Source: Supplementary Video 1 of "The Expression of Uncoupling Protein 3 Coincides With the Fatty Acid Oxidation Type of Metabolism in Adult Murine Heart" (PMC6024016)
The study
The authors compare the mitochondrial uncoupling proteins UCP2 and UCP3, other mitochondrial proteins and cell metabolism in mouse hearts of different ages and in mouse embryonic stem cells (clone D3) differentiated toward cardiomyocytes. For differentiation, LIF is omitted, cells form embryoid bodies in hanging drops, and these are moved to 6-well plates and cultured for up to 28 days.

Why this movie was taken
It is a routine check of the differentiation protocol. It appears to be a single transmitted-light view of a dense layer of unlabelled cells; the blue-green and brown tones do not appear to report any marker. The text cites it for cultures after 12 days of differentiation, but the exact day of this culture is not given. No drug or genetic change is mentioned. There is no printed clock, scale bar or label; frame interval, magnification and playback speed are not stated. The file has 313 frames.

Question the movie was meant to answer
Do the differentiated cells show any spontaneous movement, and if so, where, in what pattern and how often?

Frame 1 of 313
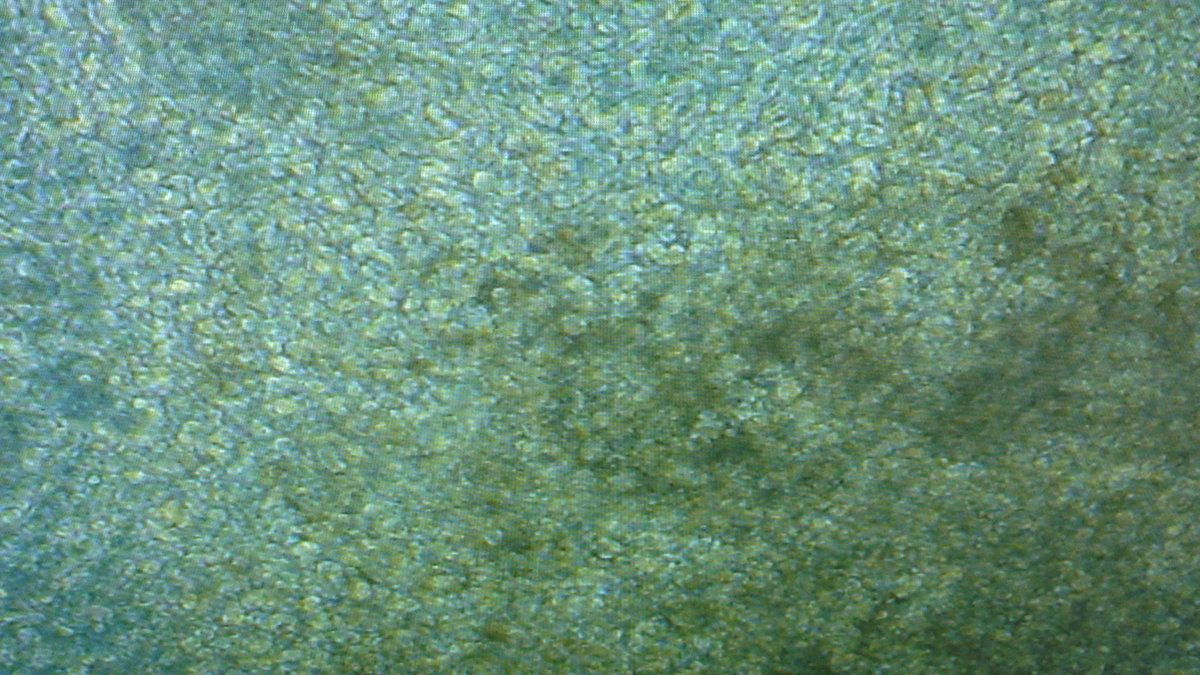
Embryonic stem cells, released from pluripotency by LIF withdrawal, have grown out of an embryoid body into crowded tissue. Small, rounded, tightly packed cells fill the field. Contrast here comes only from refraction and absorption, so the darker, blurrier patches are probably where cells pile into several layers and block more light.

In embryoid bodies generally, cells form derivatives of all three germ layers, and only some become cardiomyocytes, so this sheet is probably mixed. In mouse stem-cell-derived cardiomyocytes, spontaneous beating depends on L-type calcium channels and sodium-calcium exchange, and is tuned by the HCN pacemaker current and calcium release from the sarcoplasmic reticulum (PMC6042741). The resulting calcium rise lets immature sarcomeres shorten. Gap junctions pass the impulse on, so a connected group contracts together and tugs on its non-contractile neighbours. Pumping calcium back and cycling myosin both cost ATP, which links beating to the metabolism under study.

The movie tests whether such a working network exists here. This frame only maps where the cells are: it shows neither sarcomeres nor cell identity, and a single instant cannot tell contracted from relaxed tissue. Brief, repeated displacement returning to the same position would indicate beating; slow one-way movement would suggest migration or drift.

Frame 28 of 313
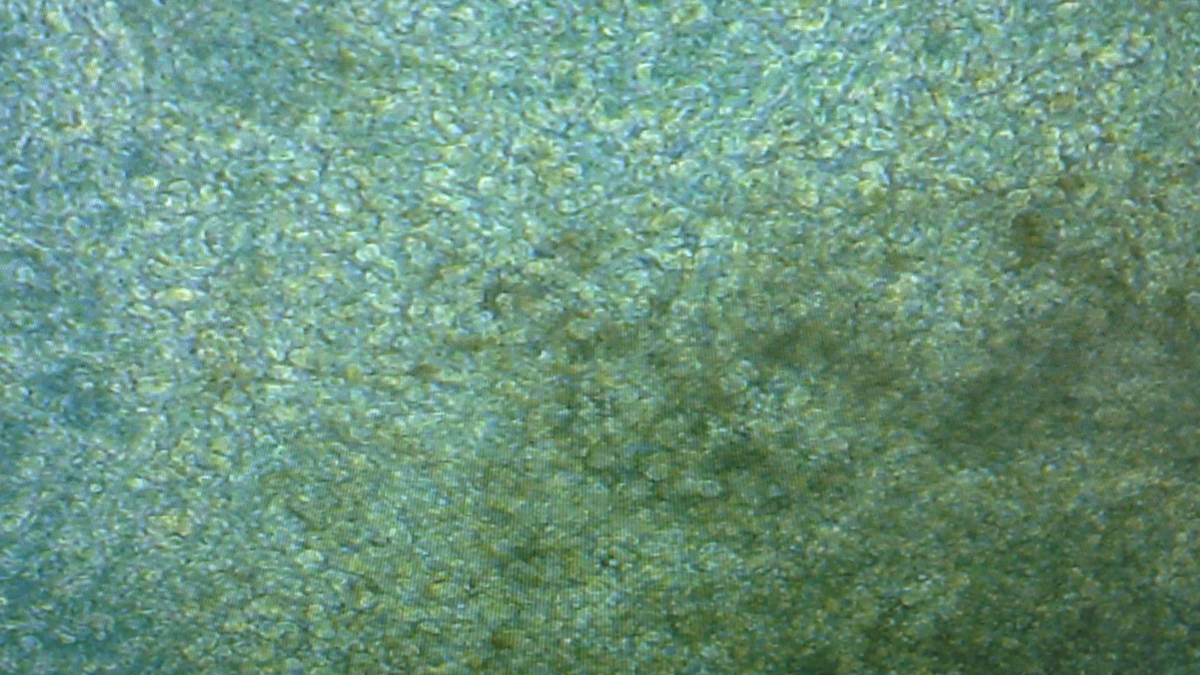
The tissue beats: its cells are already pulled out of place at frames 1 and 2, recoil by about frame 5, are pulled again at 12 to 15 and once more at 24 to 26, and are back at rest by 28. Frame 1 was therefore part of a contraction. Three excursions about 12 frames apart suggest a rhythm set by pacemaker-like cells.

Cells in the thinner sheet move most, by roughly a quarter of a cell width, and the lower and upper parts of the dense centre move toward them. The dark body beyond the centre moves only about a fifth as far. Neighbouring groups drawn together in this way argue against migration, a stage knock or a focus shift, and fit sarcomeres shortening somewhere between sheet and centre.

The second beat comes in two steps: the sheet is drawn toward its upper edge at 12 and 13, then toward the dense centre at 15. Two contractile groups may fire in sequence. Recoil probably follows calcium reuptake into the reticulum and its extrusion by sodium-calcium exchange, letting myosin detach and stretched neighbours pull back. The movement does not separate pacing cells from dragged ones.

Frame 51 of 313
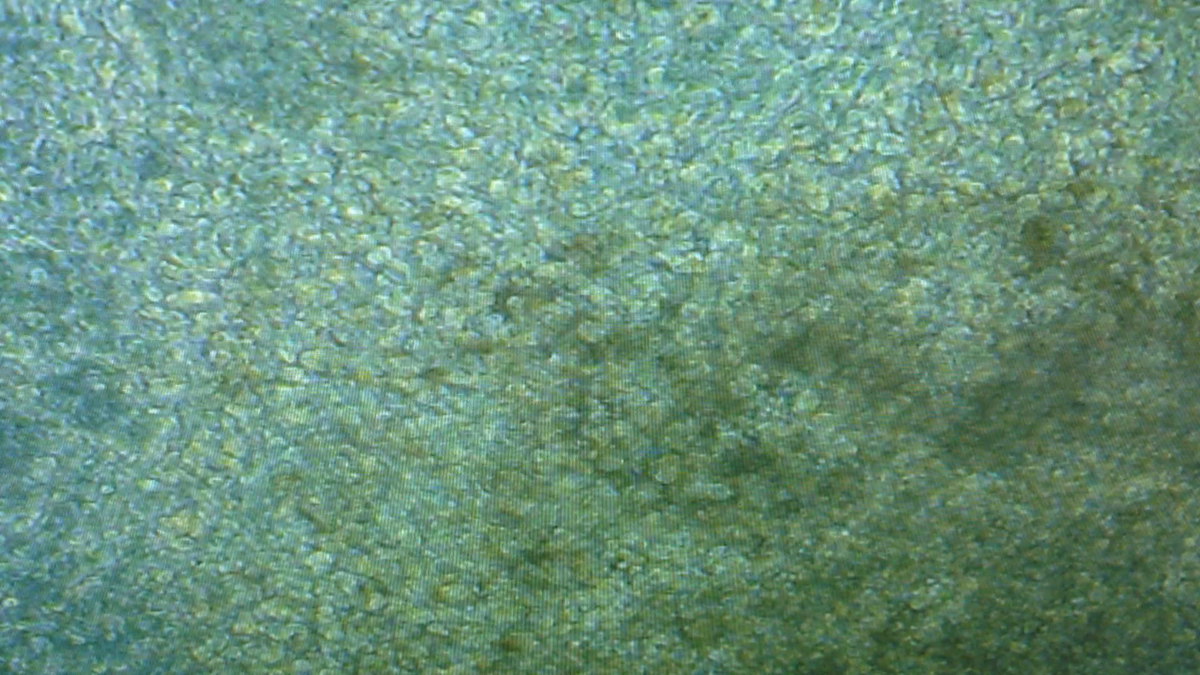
The tissue contracts and relaxes twice more. Its cells are displaced at frames 35 to 39, settle by 41, are displaced again at 48 and 49, and are back at rest by 51. These beats follow the one at 24 to 26 by about 12 and 11 frames, so the pacing looks regular so far.

The first of the two again unfolds in two steps. The thinner sheet is drawn toward its upper edge at 35 and 36, then toward the dense centre at 38 and 39, the same order as at 12 to 15. A repeated order suggests that activation reaches two contractile groups one after the other, perhaps through gap junctions, or that one group loads its attachments along a fixed path. At 48 and 49 both directions appear together, and the lower dense centre moves toward the sheet.

Tissue on both sides of the boundary moves, so the centre alone is not the source, and some of these cells are probably dragged. A residual offset shared across the whole field is drift.

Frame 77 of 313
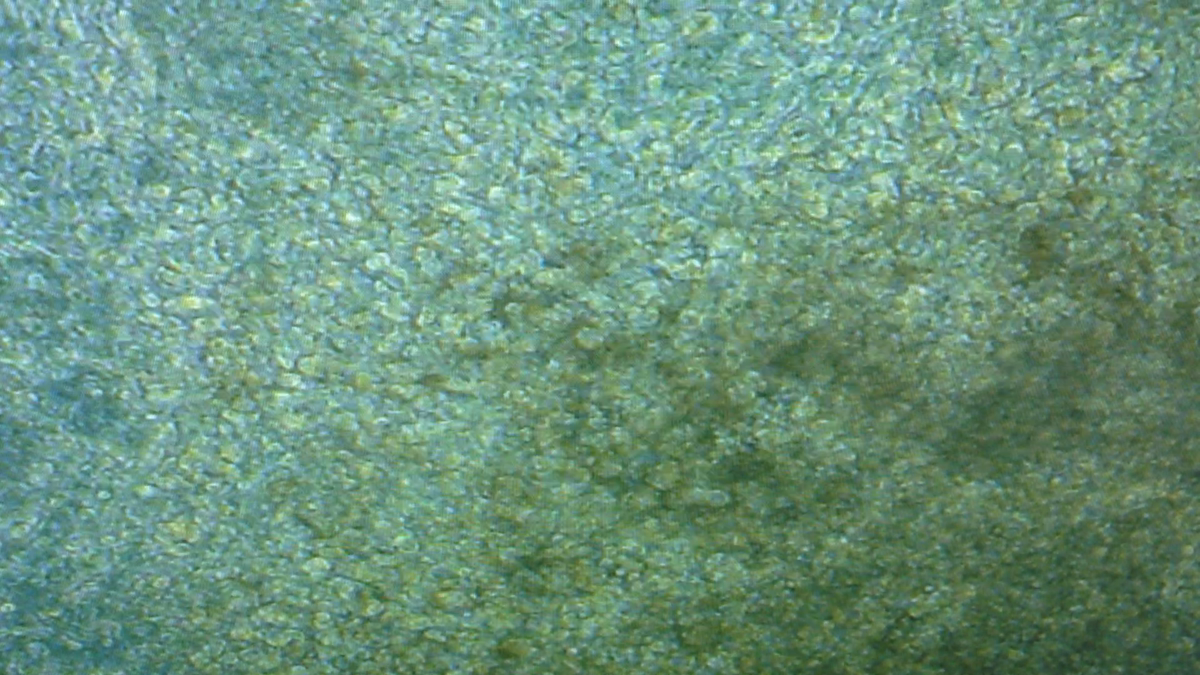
The tissue contracts twice in this interval, about 11 frames apart. Its cells are displaced at frames 59 to 63, recover by 64, move hardest at 72 and 73, and are nearly back by 74. The recoil at 73 to 74 is quick, as expected if calcium is cleared promptly and stretched attachments pull the cells home.

The first beat repeats the two-step order: the thinner sheet is drawn toward its upper edge at 59 and 60, then toward the dense centre at 62. At 72 and 73 only the upward pull on the sheet is caught, while the upper part of the dense centre moves toward the sheet by a similar distance. Opposite pulls on the two sides of a boundary fit local shortening rather than movement of the whole dish.

The filmed picture seems to refresh only about every 2.6 frames, so a beat can be caught in one step or in two, and its apparent strength varies for that reason alone. The onsets therefore fit steady pacing near 12 frames. Pacing and dragged cells still cannot be separated.

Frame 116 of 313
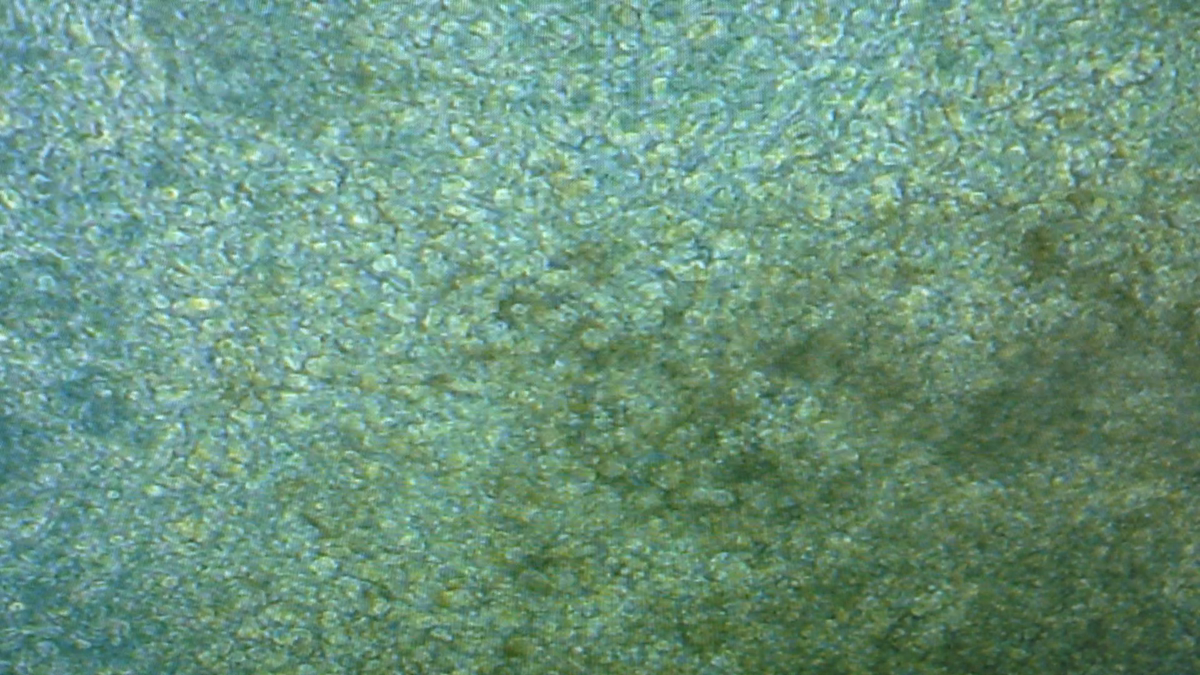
The tissue contracts three times, recoiling after each. Its cells are displaced at frames 85 and 86, at 95 to 97, and at 109 and 110, and are close to rest at 116. These centres lie about 11 to 13 frames apart and continue the earlier spacing, so one steady pacemaker near 12 frames explains them all.

The pull differs with the moment at which each beat is caught. At 95 to 97 the thinner sheet is drawn toward its upper edge, and at 95 its cells look streaked because they are moving fast. At 85 and 110 the sheet is instead drawn toward the dense centre, while the lower dense centre moves to meet it. These are the same two directions seen in sequence in earlier beats, so they are probably early and late steps of one contraction.

One elongated cell in the sheet is carried along each time and changes outline, without clear shortening along its length. It may be dragged or tilted by contracting neighbours rather than contracting itself.

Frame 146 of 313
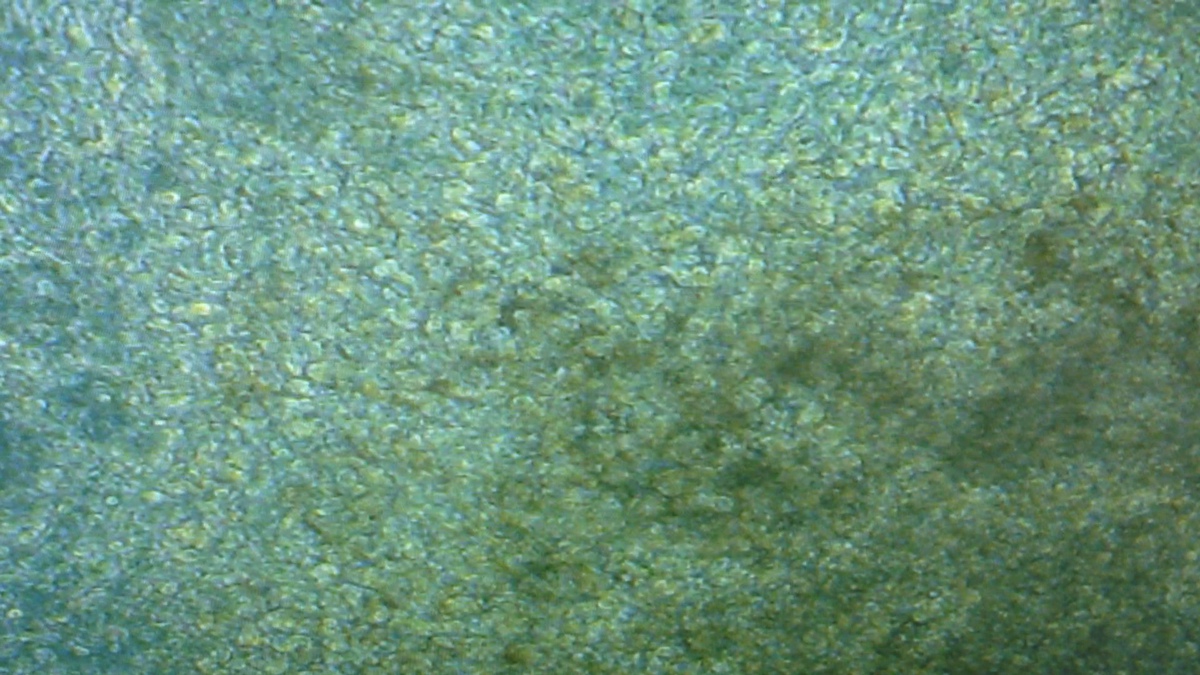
The tissue contracts three times and is finishing the last recoil as the interval ends. Its cells are displaced at frames 119 and 120, at 132 to 134, and at 143 and 144. By 146 the sheet is nearly home, still offset slightly toward the dense centre. The gaps of about 13 and 11 frames keep to the cycle near 12, with no beat skipped, so impulses appear to spread to this sheet every time.

At 120 and 133 the thinner sheet and the lower dense centre converge. At 143 the sheet is drawn toward its upper edge and the upper dense centre moves toward it; by 145 and 146 the remaining displacement points toward the centre. The upward pull again comes first, which supports a fixed order of activation or loading within each beat.

The elongated cell rides with the sheet and returns to the same place, so its attachments hold from beat to beat. The movement does not show whether it generates any of the force.

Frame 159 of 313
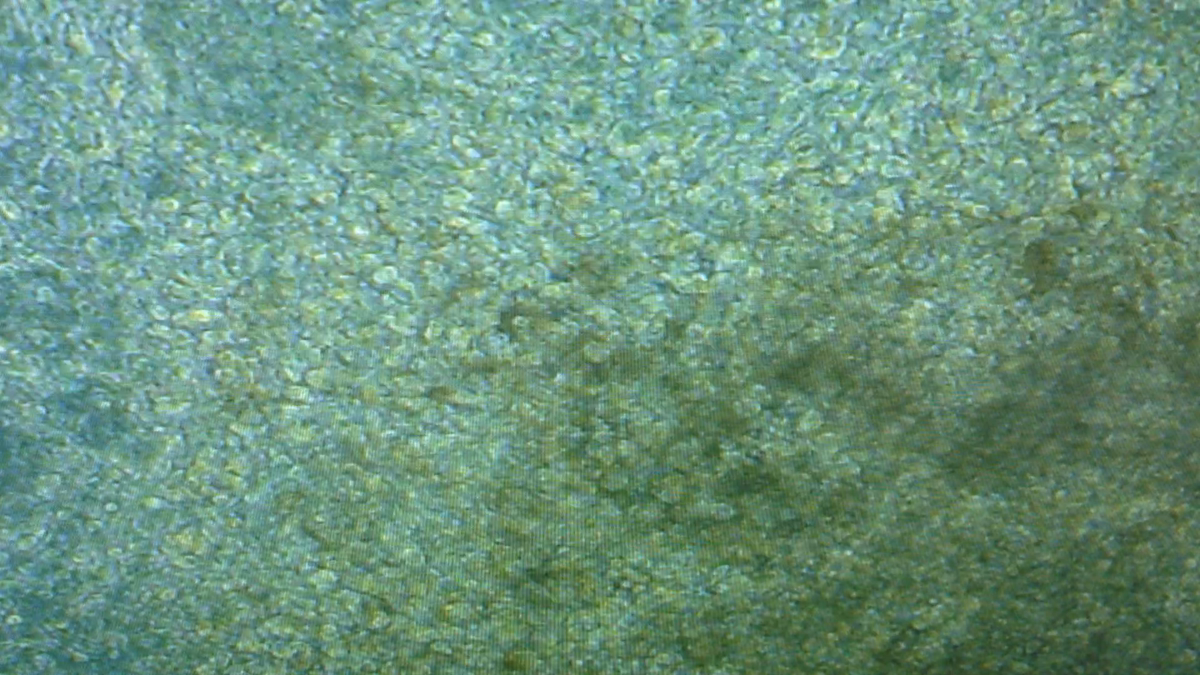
The tissue relaxes, rests and completes one more beat. The sheet regains its place by frame 148, then creeps slightly farther from the dense centre over the next several frames. A fast recoil followed by a slow one fits rapid calcium removal and elastic pull, with viscous tissue settling afterwards. During this quiet phase pacemaker cells are probably depolarising slowly toward threshold.

The next contraction is clear at 156 and 157: the thinner sheet is drawn toward the dense centre and the lower dense centre moves toward the sheet, so tissue on both sides of their boundary converges. The cells are recoiling at 158 and close to rest at 159. The whole excursion takes about four frames.

This beat follows the one at 143 and 144 by about 13 frames, within the uncertainty set by the picture's refresh, and so keeps the 12-frame cycle. Pacing cells still cannot be identified.

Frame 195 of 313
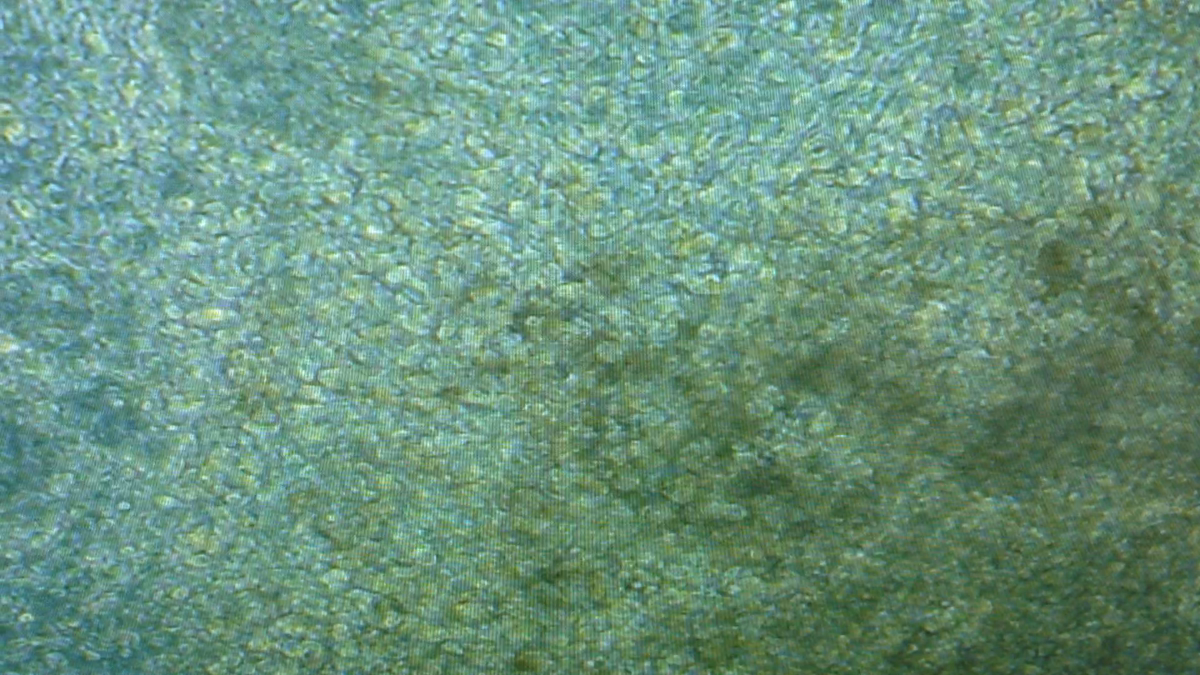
The tissue contracts three times, at frames 166 to 170, 180 and 181, and 193 and 194, and is back at rest by 195. The beats lie about 12 to 13 frames apart, so the pacemaker keeps its rhythm with none missed, and every impulse reaches both sheet and centre.

The beat at 166 to 170 again comes in two steps, with the thinner sheet drawn toward its upper edge at 167 and toward the dense centre at 169 and 170. At 181 the lower dense centre makes one of its largest moves toward the sheet. At 193 and 194 only the pull toward the centre is caught.

Separately, the elongated cell, the dense centre and the dark body all shift the same way by similar amounts between 159 and 195. This slow offset is movement of the dish or camera, and the beats stand out only once it is discounted. Cells keep the same neighbours throughout, which argues against migration or rearrangement.

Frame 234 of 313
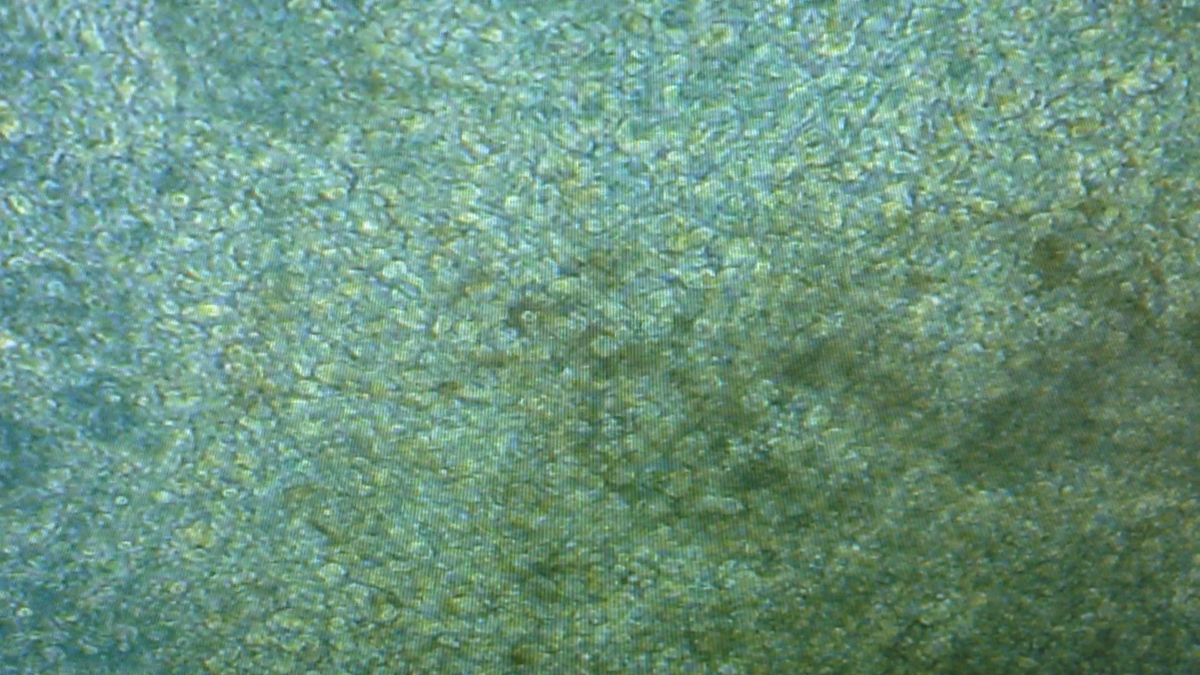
The tissue contracts three times, at frames 203 to 205, 216 to 218 and 227 to 231, and is at rest again by 234. The spacing of about 12 to 13 frames is unchanged, so pacing does not pause here and impulses do not fail to spread to this sheet.

At 203 to 205 the thinner sheet is drawn strongly toward its upper edge while the upper dense centre moves toward the sheet. At 217 both parts of the dense centre move toward the sheet as it is drawn up and inward. The last beat shows the two steps in turn: upward at 227 and 228, then toward the centre at 229 and 230. The dark body beyond the centre barely moves each time, so this is local contraction rather than a whole-field shift.

The elongated cell follows the sheet in every beat and changes outline, which suggests that contracting neighbours keep pulling on it through stable attachments. Its return again fits calcium clearance and elastic recoil.

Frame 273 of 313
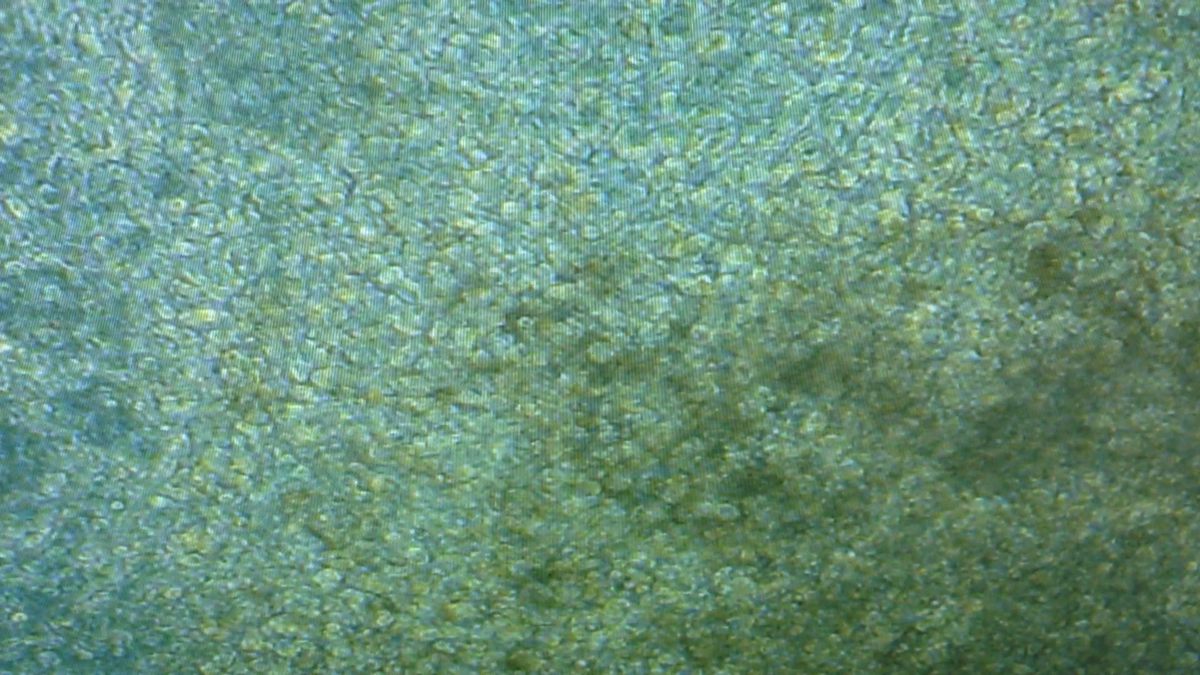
The tissue contracts three times, recoiling after each: at frames 240 and 241, at 253 and 254, and at 264 to 268. The spacing of about 12 to 13 frames continues, so the slower or intermittent pacing that a single beat might suggest does not apply.

At 241 the sheet is drawn up and toward the dense centre, and both parts of the centre move toward it. At 253 and 254 the sheet is drawn mainly toward the centre, and the lower centre moves to meet it. The last beat looks softer because the picture catches its two steps apart: the sheet moves toward its upper edge at 264 and 265, then toward the centre at 266 and 267. The dark body hardly moves in any of them, so local contraction fits better than a shift of the dish. Quick return each time again suggests that calcium is cleared and stretched attachments pull the cells back.

By 273 the whole field shares a small displacement, which is drift. Preserved neighbours again argue against migration.

